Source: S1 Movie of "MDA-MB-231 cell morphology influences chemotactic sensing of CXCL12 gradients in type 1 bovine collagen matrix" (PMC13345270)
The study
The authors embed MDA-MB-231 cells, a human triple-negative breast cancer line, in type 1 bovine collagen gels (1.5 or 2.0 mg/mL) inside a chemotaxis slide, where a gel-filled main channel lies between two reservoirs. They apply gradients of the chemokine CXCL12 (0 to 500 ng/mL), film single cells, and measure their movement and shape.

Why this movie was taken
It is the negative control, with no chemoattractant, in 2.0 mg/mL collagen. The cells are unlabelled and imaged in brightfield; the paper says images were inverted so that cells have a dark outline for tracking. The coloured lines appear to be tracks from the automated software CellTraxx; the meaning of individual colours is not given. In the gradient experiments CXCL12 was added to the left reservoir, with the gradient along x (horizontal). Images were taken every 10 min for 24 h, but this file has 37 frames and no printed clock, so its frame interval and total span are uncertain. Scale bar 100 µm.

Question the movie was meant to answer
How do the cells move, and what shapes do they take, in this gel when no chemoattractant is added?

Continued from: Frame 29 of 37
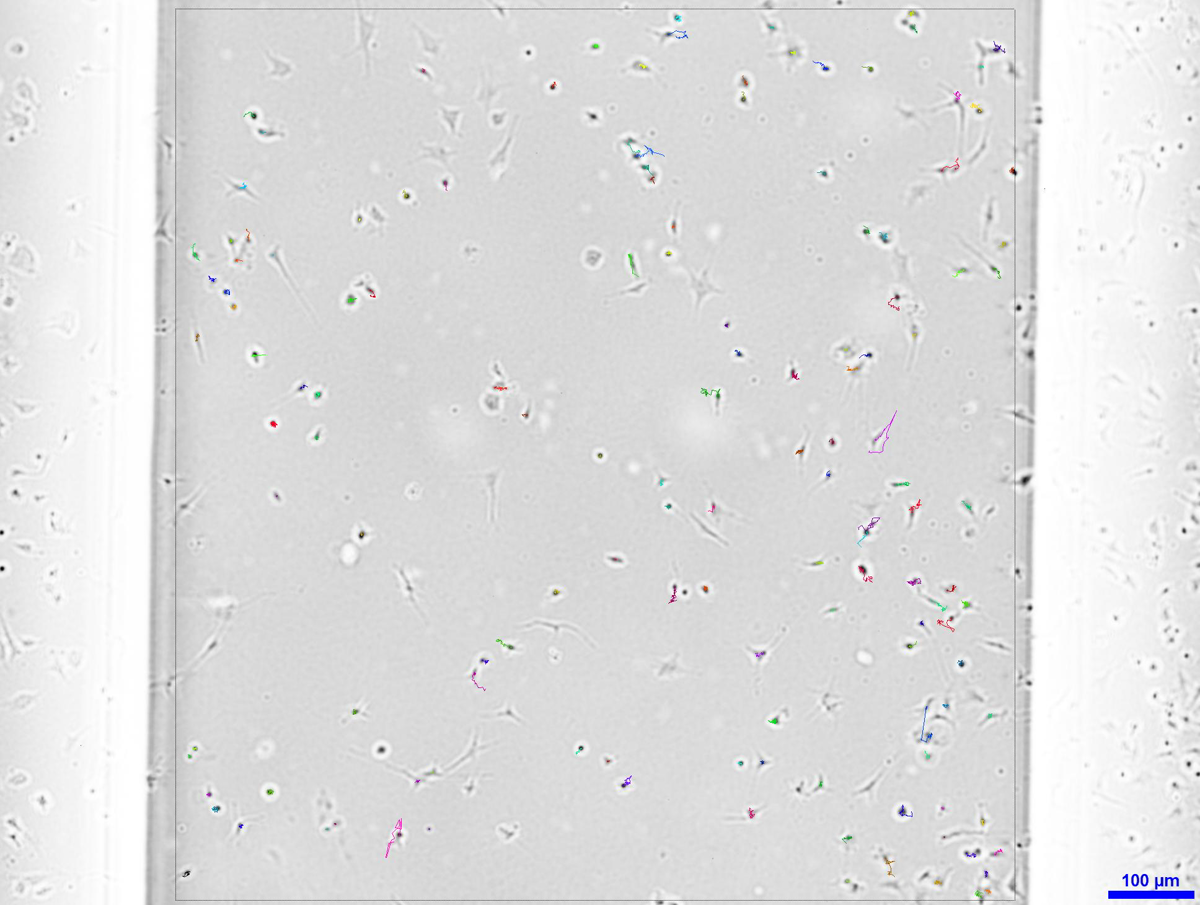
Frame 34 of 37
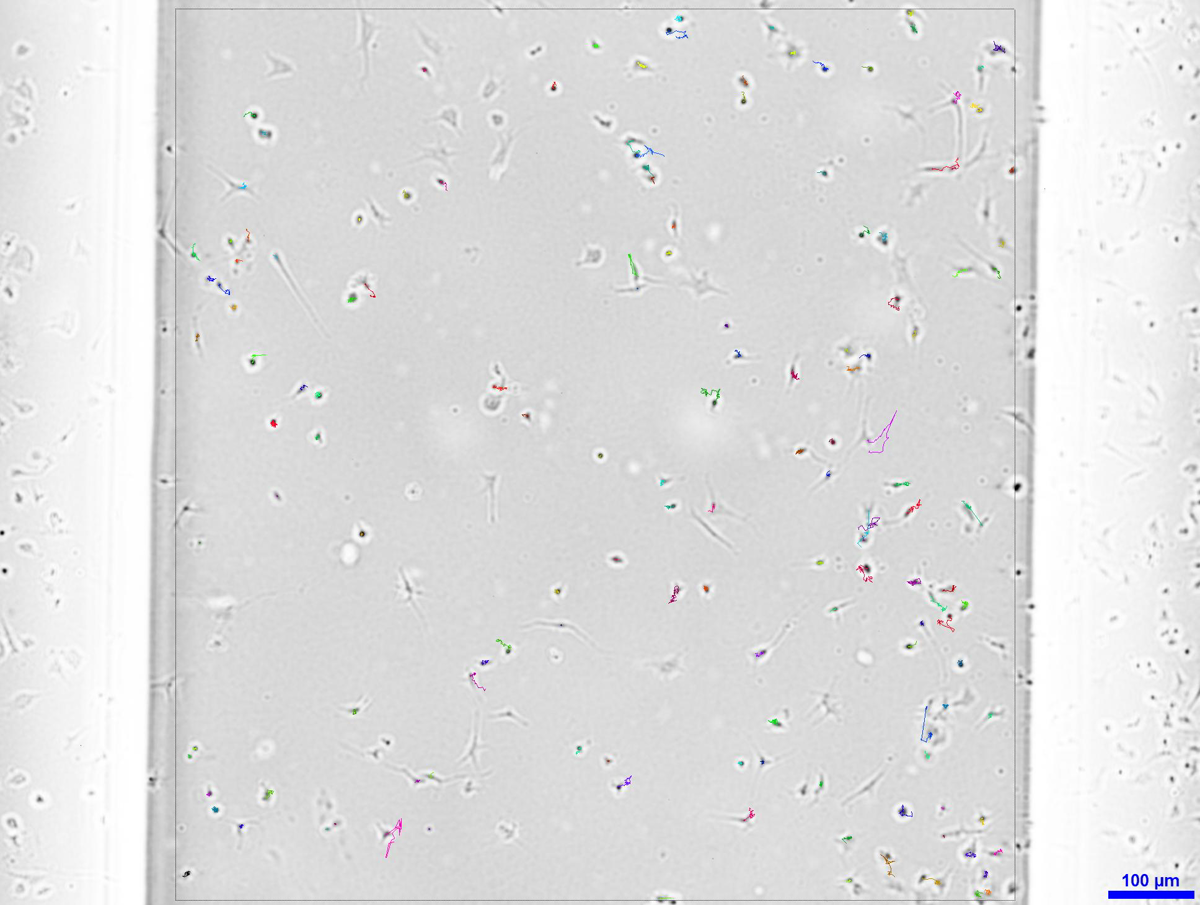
Cells are still proliferating as well as probing. The lower-left cell that had pulled in its arms stays spherical for about five frames, then stretches and splits into two smaller bodies that separate, so its rounding was mitotic. MDA-MB-231 cells in collagen are known to divide either rounded or elongated (PMC4872764).

The cells can also abandon one axis and build another. The small migrating cell near the right side loses its elongation along the old route as a faint line, about 80 µm long, comes to join it to the small group of cells above. That group had been extending fine processes toward it, so the line is probably at least partly theirs. The cell then raises a process of its own beside the line and another at its rear, shifting its body by less than 10 µm. Contact may have redirected it, which weakens the idea that one easy lane controls its direction.

The slim cell above centre completes its return, about 25 µm back along its path, and the bottom-left cell reverses again by about 20 µm. An upper-right cell instead keeps creeping toward the left reservoir, about 20 µm since frame 24.

Elsewhere, a multi-armed cell in the lower half concentrates its protrusion into one long process, and the long-tailed upper-left cell lengthens to about 115 µm with its body almost fixed. Probably rear release or forward traction is lacking. The long spindle near the lower-left boundary collapses into a small, ragged body and may be dying.

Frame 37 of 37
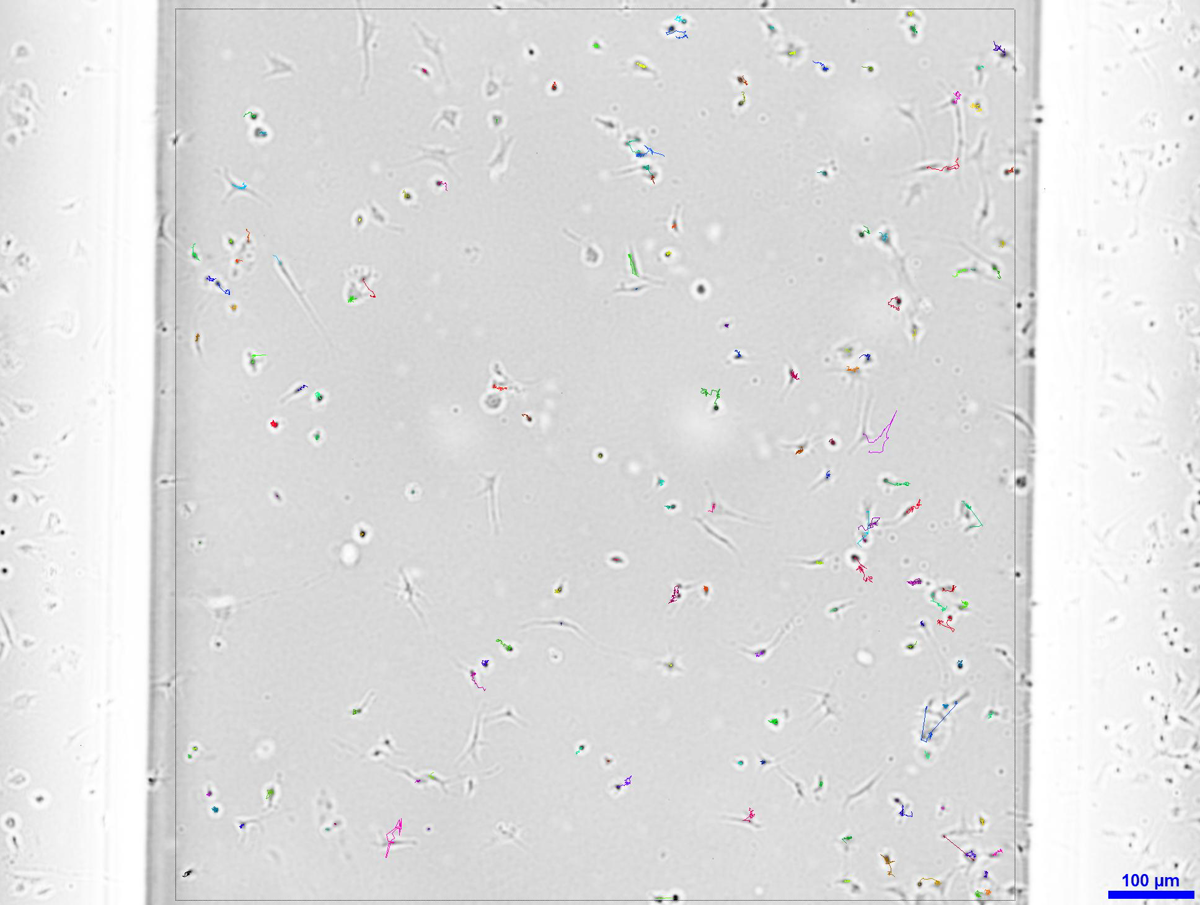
Spread cells are still collapsing, compact ones extending and some dividing as the movie ends, so the population has not settled into one shape or a migrating state. A round cell on the right gel boundary splits at frame 35 into two equal bodies lying side by side, which is most simply a division. A star-shaped cell right of centre holds its arms, then loses them all within one frame and becomes a dark sphere. That also fits mitotic rounding, though sudden loss of adhesion or early death cannot be excluded. Its broad, rounded neighbour instead grows a thin tapered process, and a compact cell near the right side becomes a short spindle.

Movement remains limited to steps. A dark, round body near the right side, probably two cells that came together earlier, shifts about 20 µm and stays round, so a long process is not always needed; it may move in a more amoeboid way or be pulled by a neighbour. The earlier best mover draws its body about 10 µm along its new axis, the long-tailed upper-left cell begins to slide after its process, and the bottom-left cell stretches out at a right angle to its old line.

The long straight track in the lower-right cluster jumps again in one frame between neighbouring cells, further supporting a tracking switch. Without chemokine, these cells remain highly active in shape but mostly local, with no visible shared heading.

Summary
MDA-MB-231 cells in this gel repeatedly extend processes, presumably through actin protrusion and integrin grip on collagen, then retract them, presumably by actomyosin contraction. Adhesion, force and fibres are not visible. The 37 frames span about 6 h if taken every 10 min, or 24 h if each step is 40 min; the file does not say.

Most cells begin compact and round (frame 1). By frames 2–4 many have grown spikes or become spindles, with bodies almost still. From frame 9 some take short steps. The best mover, near the right side, advances behind a stable process by frame 15, then slides back along its path until about frame 30 and builds a new axis. A slim cell above centre and a bottom-left cell also go out and return (frames 9–34). Round and elongated forms keep interchanging to the end. Some cells divide: a lower-left cell rounds at frame 28 and splits at frames 33–34, and others appear to divide at frames 6 and 35. A few round cells fade to granular remnants and probably die.

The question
Without chemoattractant, the cells change shape vigorously but mostly move locally. Tracked cells typically stray only about 10 µm from where they start, and roughly one in six reaches 20 µm. Their displacements average close to zero along both axes, so no shared heading is detectable. Shapes range from round through triangular and star-shaped to spindles around 100 µm long, and many cells switch between them (frames 4, 19, 29, 37). In other collagen gels this line likewise shows round, pseudopodial and spread forms with confined movement (PMC6853323).

The movie answers the shape question clearly and the movement question partly. Many pale, elongated cells carry no track, so tracks may favour compact cells. Some long straight tracks, as in the lower-right cluster (frames 12–37), are probably identity switches. Speed needs calibrated timing.

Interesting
First, elongation and travel are uncoupled: an upper-left cell reaches about 115 µm while its body hardly moves (frames 24–34), sliding only slightly at the end. Rear release or traction may be limiting. I am confident of the pattern, not the cause. Traction microscopy with integrin or myosin inhibition would test it.

Second, three cells retrace their paths (frames 14–34). They may follow fibres or tunnels they opened, but simple bipolar reversal is possible, and the first cell changes axis when a neighbour's process reaches it (frames 29–37). Confidence in lanes is low. Collagen reflection imaging with protease inhibition would help.

Third, a round cell can be several things here: not yet spread, dividing, dying, or even moving while round. One rounding ended in clear division (frames 28–34), while another faded (frames 17–28). Shape counts alone would mix these states, and the large pale cells might even be attached to a chamber surface. Confocal depth imaging with viability, cell-cycle and adhesion reporters could separate them.

